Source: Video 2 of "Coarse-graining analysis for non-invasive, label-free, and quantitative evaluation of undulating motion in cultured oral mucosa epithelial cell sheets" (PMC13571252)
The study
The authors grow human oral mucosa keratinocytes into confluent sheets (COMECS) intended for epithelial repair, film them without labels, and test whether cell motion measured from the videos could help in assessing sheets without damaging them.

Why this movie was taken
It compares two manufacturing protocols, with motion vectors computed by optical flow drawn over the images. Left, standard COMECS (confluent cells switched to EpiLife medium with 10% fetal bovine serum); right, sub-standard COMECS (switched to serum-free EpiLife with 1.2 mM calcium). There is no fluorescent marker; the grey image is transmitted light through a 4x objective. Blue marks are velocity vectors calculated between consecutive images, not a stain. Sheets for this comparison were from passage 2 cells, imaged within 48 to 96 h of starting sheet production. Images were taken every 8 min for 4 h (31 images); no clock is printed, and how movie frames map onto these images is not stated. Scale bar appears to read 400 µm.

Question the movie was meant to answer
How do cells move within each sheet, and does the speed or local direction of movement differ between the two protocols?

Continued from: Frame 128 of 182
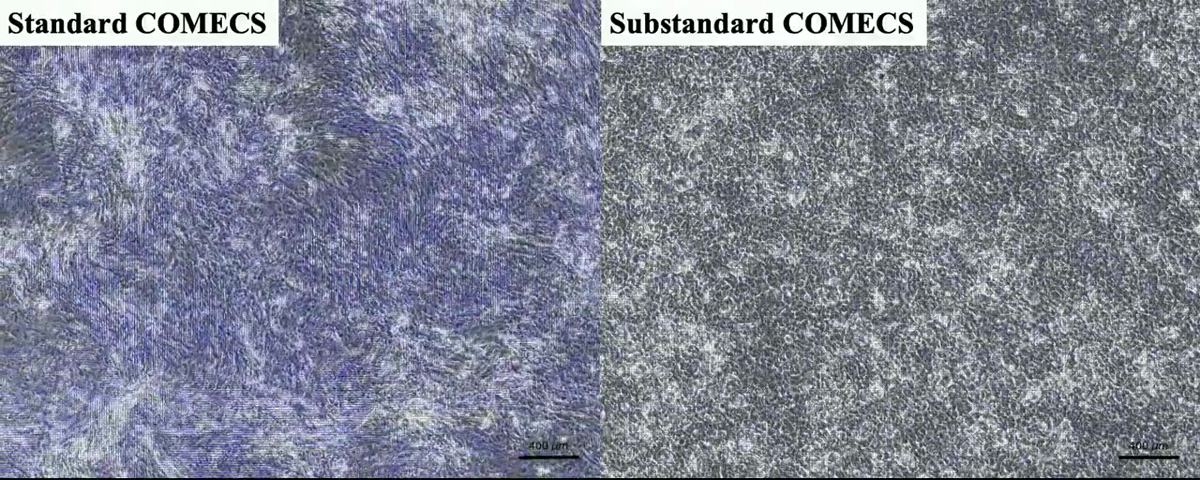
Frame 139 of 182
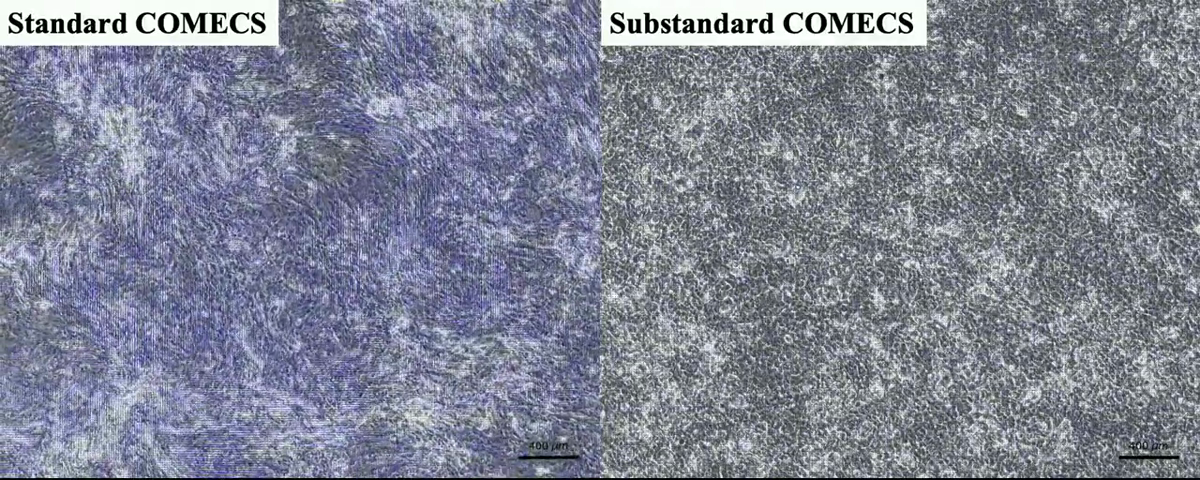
The standard sheet's keratinocytes keep moving as coupled groups at an unchanged pace, while another floating body crosses above them. In the group right of centre, a paler, densely marked patch appears in the first of two steps and a second pale area, closer to the middle, in the second. In the unlabelled recording this is a hazy clump about 200–300 µm across that shifts nearly 0.9 mm between the two images, far faster than any cell moves. The patches therefore report neither rising traction nor a change in cell thickness. Because the flow estimate follows whatever moves in the image, vectors directly beneath the clump cannot be trusted.

Around it, cells keep heading toward the lower edge at about 68–74 µm/h. The group above, once directed mainly toward the other panel, is turning the same way, so neighbouring streams are gradually coming into line.

The substandard sheet's compact cells and clusters show no clear change after about 3 h, so any movement within their cages has produced no visible net rearrangement.

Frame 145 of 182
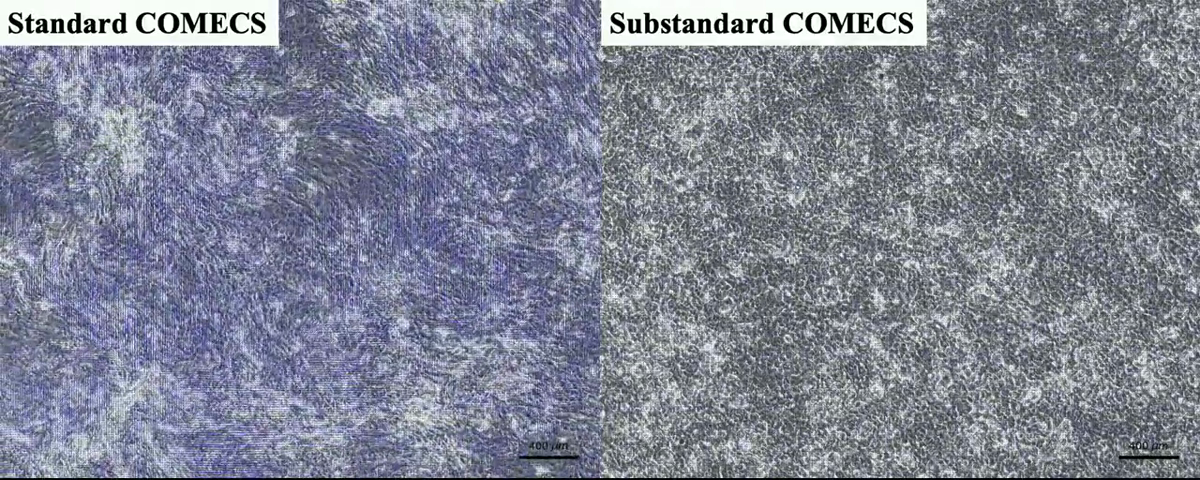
The standard sheet's keratinocytes keep their moving pattern through the single update at the end of this interval. The pale area in the group right of centre gives way to ordinary cell texture, because the floating clump has drifted on toward the lower middle, where the newly pale area now lies. The compact region it leaves still carries dense up-and-down vectors, which belong to the cells.

The fine crosswise lines in the lower middle also belong to the cells. Flow in the unlabelled recording shows them moving away from the other panel at roughly 65–70 µm/h, below cells that head toward the lower edge. This crosswise stream has been present for hours and has slowly enlarged, covering about 0.9 mm² now. The layer between the two headings stays continuous, so the cells are turning from one into the other, probably guided by their junctions and by the crowding below.

The substandard sheet shows no clear change.

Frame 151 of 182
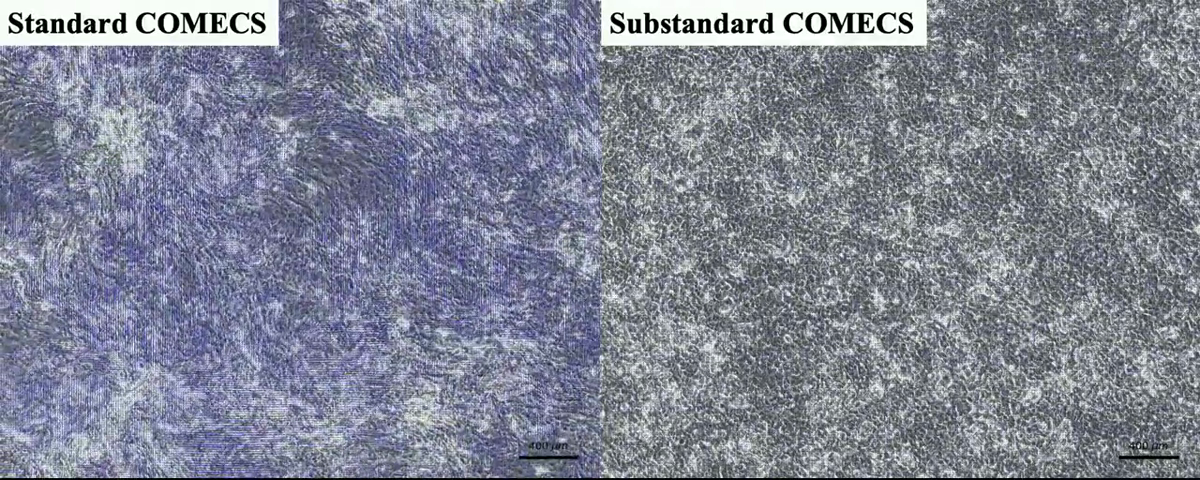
The standard sheet's keratinocytes keep their coupled motion without measurable slowing across the one update at the end of the interval. Speed corrected for the shift common to the field remains near 44 µm/h in the unlabelled recording, and the up-and-down group right of centre keeps heading toward the lower edge, so the slightly thinner vectors across the middle do not indicate relaxing traction.

Toward the lower middle, the pale area shifts as the floating clump continues toward the lower edge, but the crosswise lines remain. The cells there move away from the other panel at close to 70 µm/h, beneath cells heading toward the lower edge. The heading changes by almost a right angle over a few hundred micrometres without any gap, so the stream bends within a continuous layer, which junctions can permit if cells slide past neighbours gradually.

The substandard sheet's compact packing and clusters show no clear change.

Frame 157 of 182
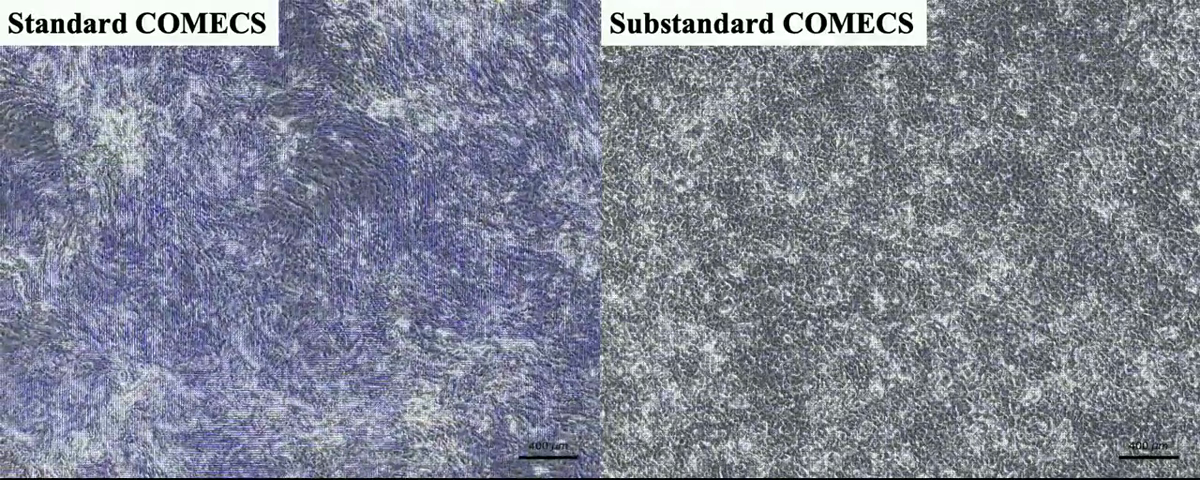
The standard sheet's keratinocytes keep moving as coupled groups, and the crosswise stream in the lower middle persists. In the unlabelled recording its cells travel away from the other panel at about 68 µm/h, while those above head toward the lower edge. The area moving this way is about 1 mm², hardly more than one update earlier, so the stream is well established rather than newly widening. Its straight, evenly spaced lines are the drawn vectors of many cells sharing a heading, and the cells beneath do move to match.

The pale haze in the lower part of the sheet is the floating clump, now nearing the lower edge.

At the stream's outer end, it still runs into cells coming from the outer margin and from above, and the layer there has continued to brighten, as expected if cells accumulate where streams meet.

The substandard sheet's cobblestone packing and clusters show no clear change, consistent with continued caging.

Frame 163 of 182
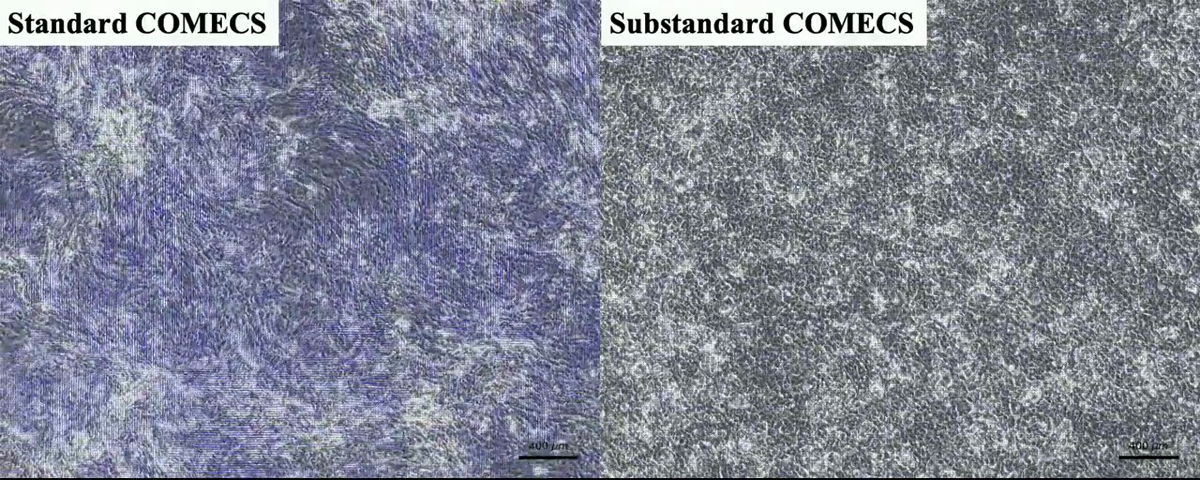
The standard sheet's keratinocytes keep moving as coupled groups, with no measurable slowing in the one update at the end of the interval. Vectors look thinner on the left side, but cells in that stream still travel at about 79 µm/h toward the lower edge in the unlabelled recording. The thinning is therefore probably a matter of contrast or of how the vectors are drawn, and the cells' traction appears sustained.

The crosswise stream in the lower middle persists at about the same extent, 1 mm², so its growth has levelled off. Its cells keep moving away from the other panel, bending out of the stream above without a gap between them.

The substandard sheet shows no clear change: after about 3.6 h, its compact cells and clusters still hold position.

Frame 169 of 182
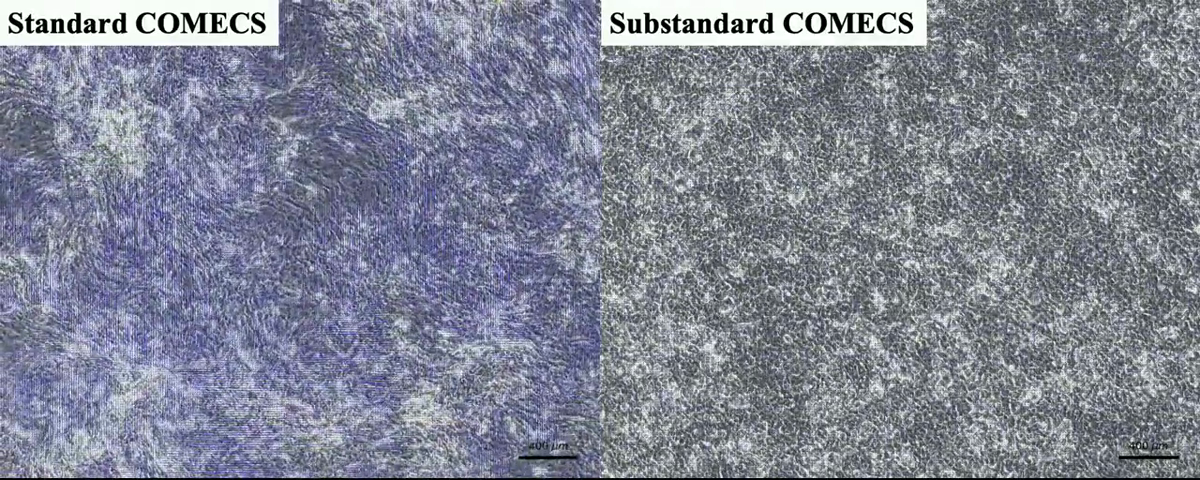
The standard sheet's keratinocytes keep moving as coupled groups through one more update. Speed on the left side is about 76 µm/h, only a few percent below the previous step, and sheet-wide speed corrected for the common shift stays near 44 µm/h. Any easing of traction is thus too small to separate from step-to-step variation, even though the vectors look thinner. The stream still heads toward the lower edge.

The crosswise stream in the lower middle persists, somewhat slower at about 60 µm/h, with its cells still moving away from the other panel. Cells from these streams continue to meet toward the lower outer corner, where the bright, probably crowded region persists. Slowing of the crosswise cells could reflect resistance from that crowd, though this is a guess from one small change.

The substandard sheet shows no clear change; its cobblestone packing and clusters hold.

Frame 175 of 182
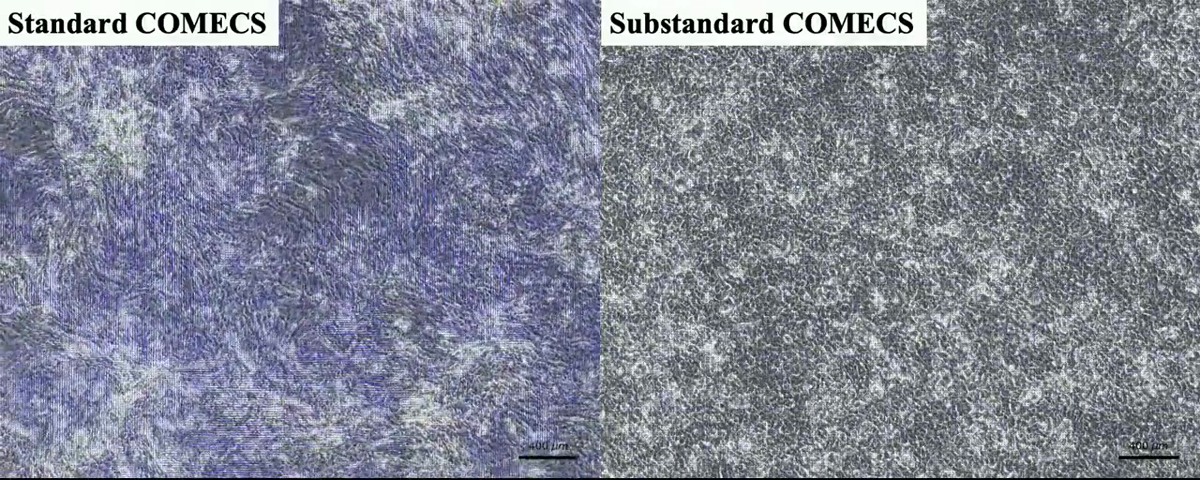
The standard sheet's keratinocytes are still moving as coupled groups near the end of the recording. Cells on the left side and right of centre travel at about 73 and 68 µm/h, each less than a tenth below their speed a few steps earlier, while the once-crosswise group left of centre stays near 88 µm/h. Slowing is therefore slight and local. Jamming is unlikely, because corrected speed across the sheet remains near 43 µm/h.

What has changed is where cells are going. The group left of centre now heads almost straight toward the lower edge, having turned about 70° since the start without losing speed. The crosswise stream in the lower middle persists at similar extent, and its cells still move away from the other panel.

The substandard sheet shows no clear change. After about 3.8 h, its cobblestone packing and clusters remain in place, consistent with caged cells, although weak traction would look the same.

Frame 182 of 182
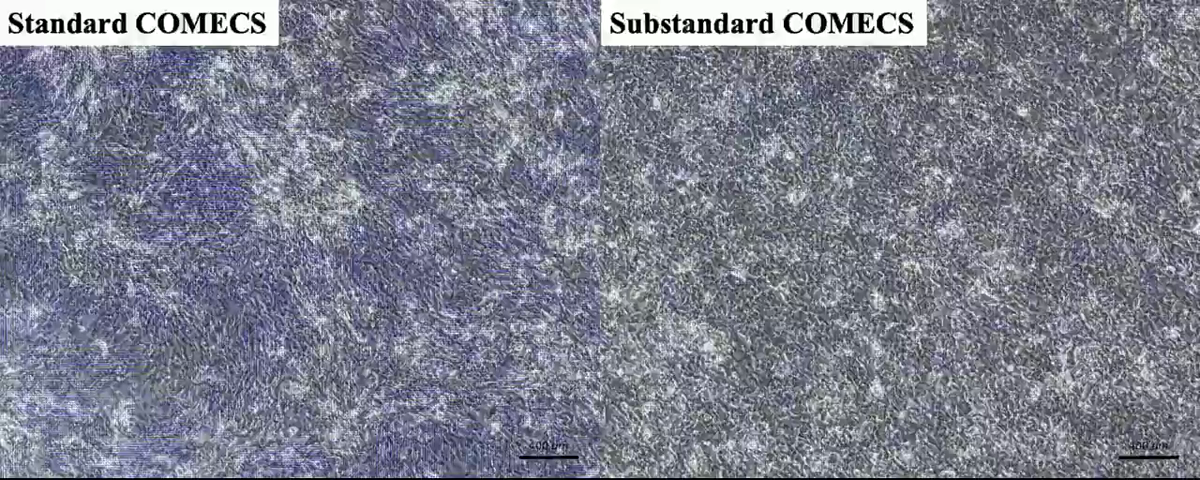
The keratinocytes show no visible change through frame 180, then both sheets switch abruptly to a different cell pattern at once. Crawling cells could not rearrange both layers in one step, and the new pattern matches frame 1 in both sheets, so the movie has looped to its start. Its 31 images gave 30 vector fields, each held for about six frames.

The cut compares the two ends of the 4 h. In the standard sheet, nothing of the final pattern matches the first. Following the flow in the unlabelled recording, cells travelled a median of about 230 µm, most between 130 and 300 µm, so local architecture was rebuilt by steady streaming; part of that distance is a shift common to the field, which could include stage drift. In the substandard sheet, the final layer still lines up with the first to within about 7 µm in most places. Clusters stay where they were, while fine texture changes in place, and much of the difference seen across the cut comes from the soft image after it. Its cells may reshape within their cages, but they hardly leave them.

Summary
Oral mucosa keratinocytes crawl by actin-driven protrusion and integrin traction, while cadherin junctions and desmosomes couple them to neighbours, so a confluent sheet can move only by rearranging together. Each 8 min image is held for about six frames, and at frame 181 the movie loops to its start. In the standard sheet, cells streamed in groups throughout. With the shift common to the field removed, flow in the unlabelled recording rose from about 34 µm/h in the first, soft image pair to about 47 µm/h near 90 min, then held at 43–44 µm/h. Headings changed more than speed: the coherent group left of centre turned about 70° without slowing, and a crosswise stream in the lower middle grew to about 1 mm². Cells travelled a median of roughly 230 µm, including any stage drift. Where streams met, the layer brightened; where they parted, it darkened. The substandard sheet stayed cobblestone-like, its pattern displaced by no more than about 7 µm in most places after 4 h.

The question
The movie answers clearly for these two sheets. Measured in the same way, standard cells moved at about 45 µm/h and substandard cells at about 2–4 µm/h, near the detection limit. Direction differs too: standard velocities remain similar between neighbours, with correlation halving at about 350 µm or more, whereas residual substandard motion loses correlation within about 100 µm, as noise would. One sheet per protocol cannot show reproducibility or separate serum from calcium. The dense knot at frames 79–90 and several pale patches, including those near frames 121 and 139, are out-of-focus bodies drifting above the cells; they would distort a whole-field mean. The crosswise lines around frames 145–175 are real cell motion.

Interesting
First, converging streams seem to build thick spots. Across the standard sheet, brightness gain tracked measured convergence closely (correlation about −0.9 between divergence and brightness change in 0.28 mm blocks), with no such relation in the substandard sheet. I am confident of the link, less that brightness means stratification. Z-sections with nuclear counts and involucrin staining at meeting zones would test it, and would show whether motion makes a sheet uneven.

Second, the missing serum may explain the still sheet better than the added calcium. In another human keratinocyte line, serum set quiescent confluent sheets streaming, and lowering calcium in EGF-stimulated sheets disordered motion without reducing maximum speed (PMC6131553); serum acted through a burst of actomyosin traction (PMC9371707). My confidence is moderate, since cells and media differ. Varying serum, EGF and calcium separately, with traction microscopy, would decide.

Third, standard cells look elongated, yet cell orientation matched flow direction only weakly, and hardly at all after removing the common shift. Alignment therefore probably does not steer the streams by itself. Confidence is low, because low-magnification texture is a poor measure of cell shape; membrane-labelled cells tracked with their nuclei would show whether shape or motion changes first.

